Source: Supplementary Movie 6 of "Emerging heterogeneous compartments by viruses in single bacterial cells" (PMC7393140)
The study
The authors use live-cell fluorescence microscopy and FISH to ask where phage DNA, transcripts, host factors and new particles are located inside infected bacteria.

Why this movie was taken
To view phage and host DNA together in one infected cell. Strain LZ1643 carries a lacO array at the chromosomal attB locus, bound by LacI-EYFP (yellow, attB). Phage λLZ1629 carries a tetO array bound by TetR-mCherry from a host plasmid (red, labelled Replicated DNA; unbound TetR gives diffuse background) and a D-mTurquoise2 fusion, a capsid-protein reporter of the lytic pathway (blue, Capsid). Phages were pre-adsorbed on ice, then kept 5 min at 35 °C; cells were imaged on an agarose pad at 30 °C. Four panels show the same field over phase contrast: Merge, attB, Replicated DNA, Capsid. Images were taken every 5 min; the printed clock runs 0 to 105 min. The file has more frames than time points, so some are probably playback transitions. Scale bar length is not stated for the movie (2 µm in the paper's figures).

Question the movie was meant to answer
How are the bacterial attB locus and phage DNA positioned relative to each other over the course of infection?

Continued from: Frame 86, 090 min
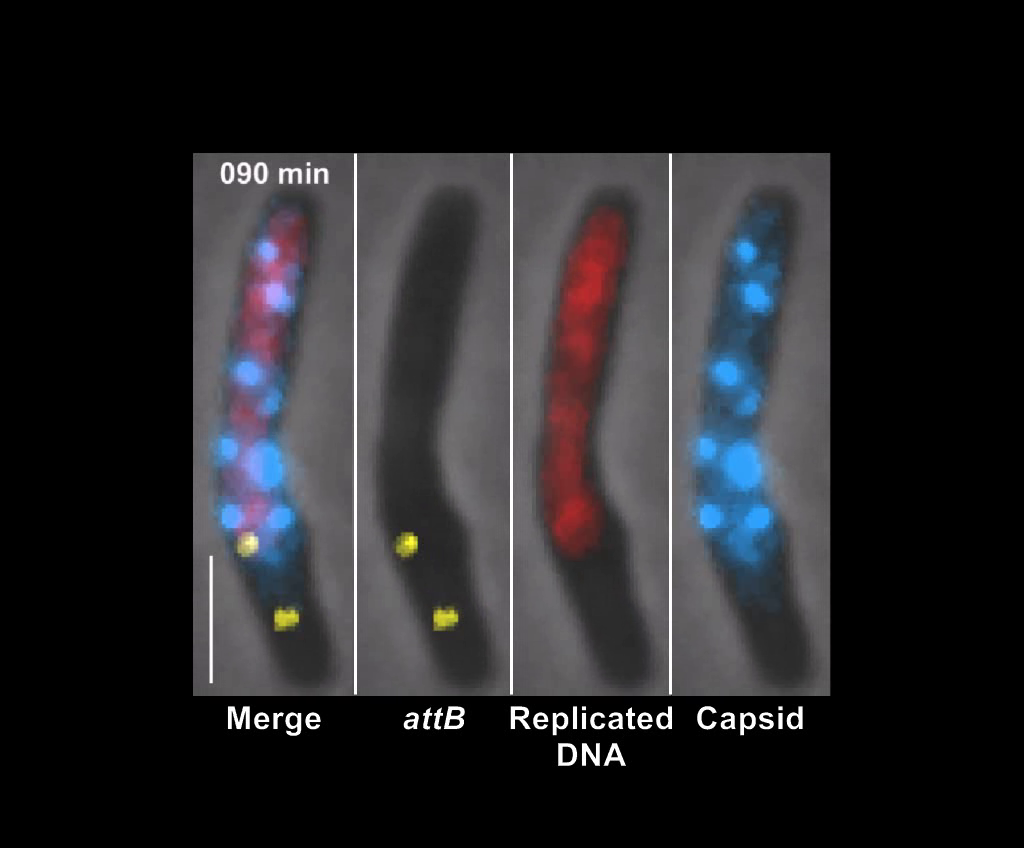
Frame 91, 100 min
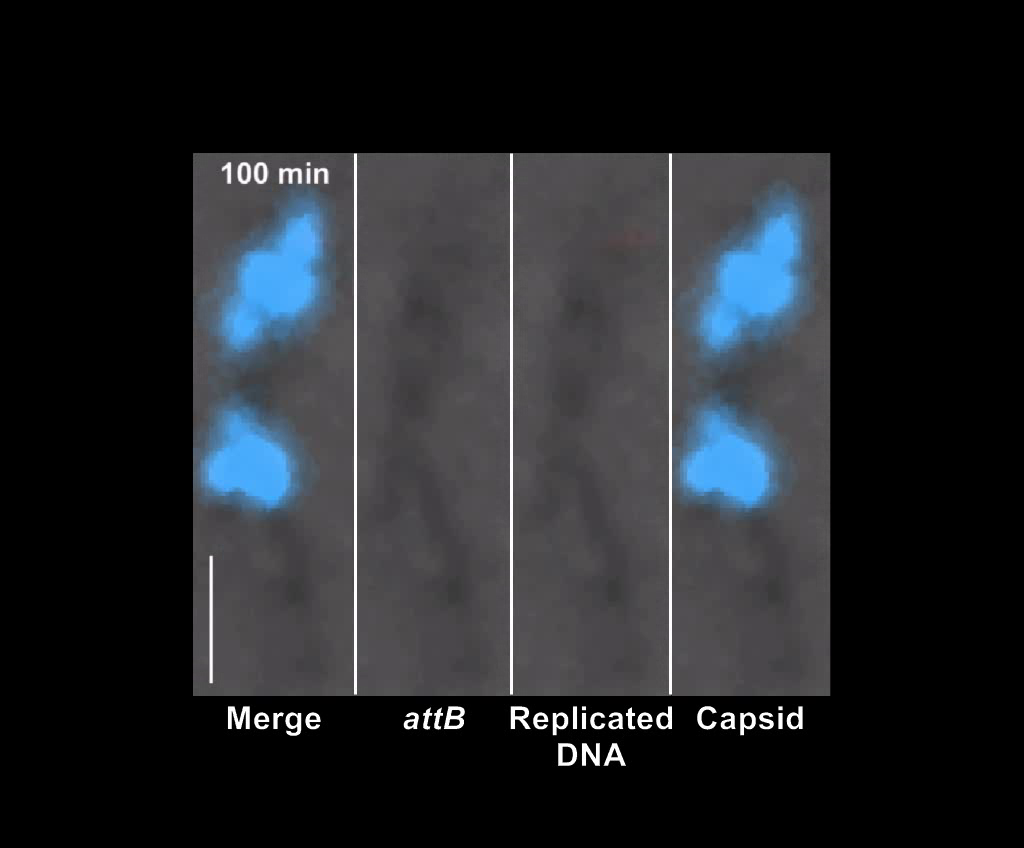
The infected cell has lysed between 95 and 100 min, completing the lytic programme. At 95 min it was still intact but barely elongating, with larger capsid clusters and a new bright one at the phage-side pole. Labelled phage DNA had thinned toward that pole and was now strongest in the lobe past midcell. By 100 min the phase-dark body is gone, leaving faint remnants. In known lambda lysis, holin S opens the inner membrane, endolysin R degrades the wall and spanins Rz/Rz1 breach the outer membrane [PMC10865782], explaining an abrupt end after prolonged capsid buildup.

Both attB foci and nearly all TetR-mCherry disappear, probably as DNA spreads and the reporters dissociate and dilute. D-mTurquoise2 instead remains as two large masses near the former phage territory. Freely dispersing virions should scatter, so these are probably particles or D aggregates held in debris under the agarose; saturation hides which.

Before lysis, the nearer attB still partly overlapped the phage front, as at 90 min, while the farther one stayed clear. The proximity therefore lasted through two successive images, but crowding into the same space and true association cannot be told apart.

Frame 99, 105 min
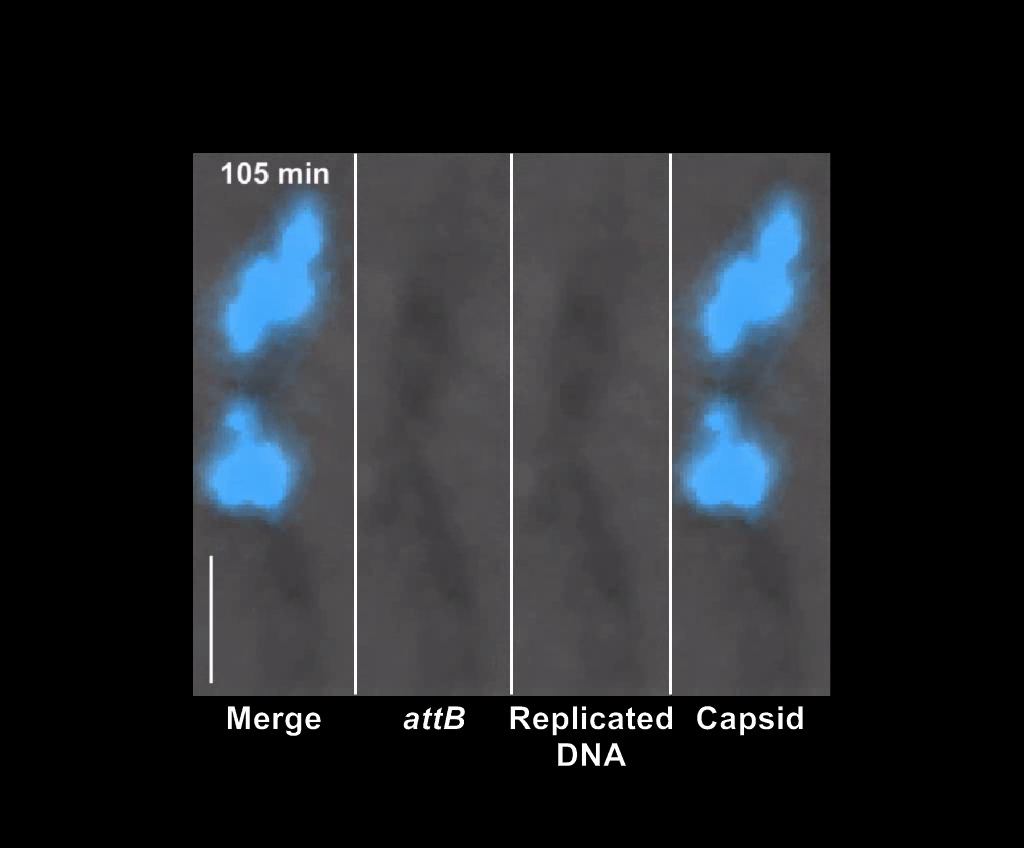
The lysed cell is now only debris, and most of its visible D-mTurquoise2 stays put. The two capsid masses keep their places from 100 to 105 min but change shape: lobes merge in the one nearer the phage-side pole, and the other extends a small knob toward it, with faint haze between. Free virions or soluble D should diffuse many cell lengths in five minutes, so this material is probably trapped or aggregated in debris under the agarose, loosening slowly. Saturation hides whether any has escaped, and the signal cannot show whether the particles are infectious.

The last trace of TetR-mCherry is gone and attB remains undetectable, so no host or phage DNA can be followed further.

Across this infection, phage DNA grew as one territory from near a pole, while attB loci mostly shifted away or wandered locally. Late proximity came mainly from phage expansion, with no evident directed approach. This is one lytic cell, so it cannot show how attB behaves in lysogeny.

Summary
Phage lambda here completes a lytic infection: its DNA multiplies in one place, late genes produce capsid protein, and the host bursts. At 0 min TetR-mCherry already marks a focus near one pole, and each half of the constricted host carries one attB focus. The focus brightens by 10 min and becomes a single large territory by 20 to 30 min, fitting replication of copies that stay clustered. Diffuse TetR almost vanishes by 30 min, while a non-lytic cell in a companion movie keeps it, so capture by new tetO copies probably outweighs bleaching. By 35 min the nearer attB crosses midcell, leaving the phage half without an attB focus. By 55 min phage DNA follows it past midcell.

D-mTurquoise2 is first suspected at 60 min and clear by 65 to 70 min. By 80 to 95 min it forms bright clusters, mostly within or beside phage DNA, probably heads or D aggregates, while host elongation slows. The cell lyses between 95 and 100 min. Both DNA signals are then lost, while capsid masses persist to 105 min.

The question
Partly answered. Phage DNA and attB began close but separate (0 min), then moved apart as the phage territory grew (15 to 40 min), to about 15% of cell length. From 45 min the phage front advanced faster than the nearer attB receded, so the gap narrowed to almost nothing (80 min). The nearer locus partly overlapped the front at 90 and 95 min, up to lysis. The farther attB stayed clear. Nothing suggests directed approach; displacement plus local wandering fits better. Companion movies agree: attB loci go to opposite poles when phage DNA grows between them, and stay pinned near midcell when it grows at both poles. Five-minute sampling could miss brief contacts, and projected overlap cannot prove contact or integration; in other work, late overlap occurs in lytic cells even without integrase [PMC5300877]. One lytic cell says nothing about lysogeny.

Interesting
First, the host grew about 1.6 times longer, yet its early constriction partly relaxed and it never divided, whereas the non-lytic companion cell constricted and divided. Lambda Kil, known to block FtsZ ring assembly [PMC3961180], may have halted division. Confidence is low, since bending could contribute; compare kil-mutant phage and uninfected cells with labelled FtsZ.

Second, both attB loci ended up in the half away from the phage's starting pole. Replicating phage DNA may crowd out the host nucleoid. Confidence is moderate for these loci, helped by the companion movies, and low for the whole chromosome; label the nucleoid with HU and test replication-defective O or P mutant phage.

Third, many capsid clusters flank phage DNA or sit where TetR is weaker than average, and large masses outlast lysis, also in a companion cell. Heads may assemble at the territory's edges, or D may aggregate. Confidence is low, because some clusters overlap labelled DNA; compare terminase mutants, which cannot package, and examine cells by cryo-electron tomography.

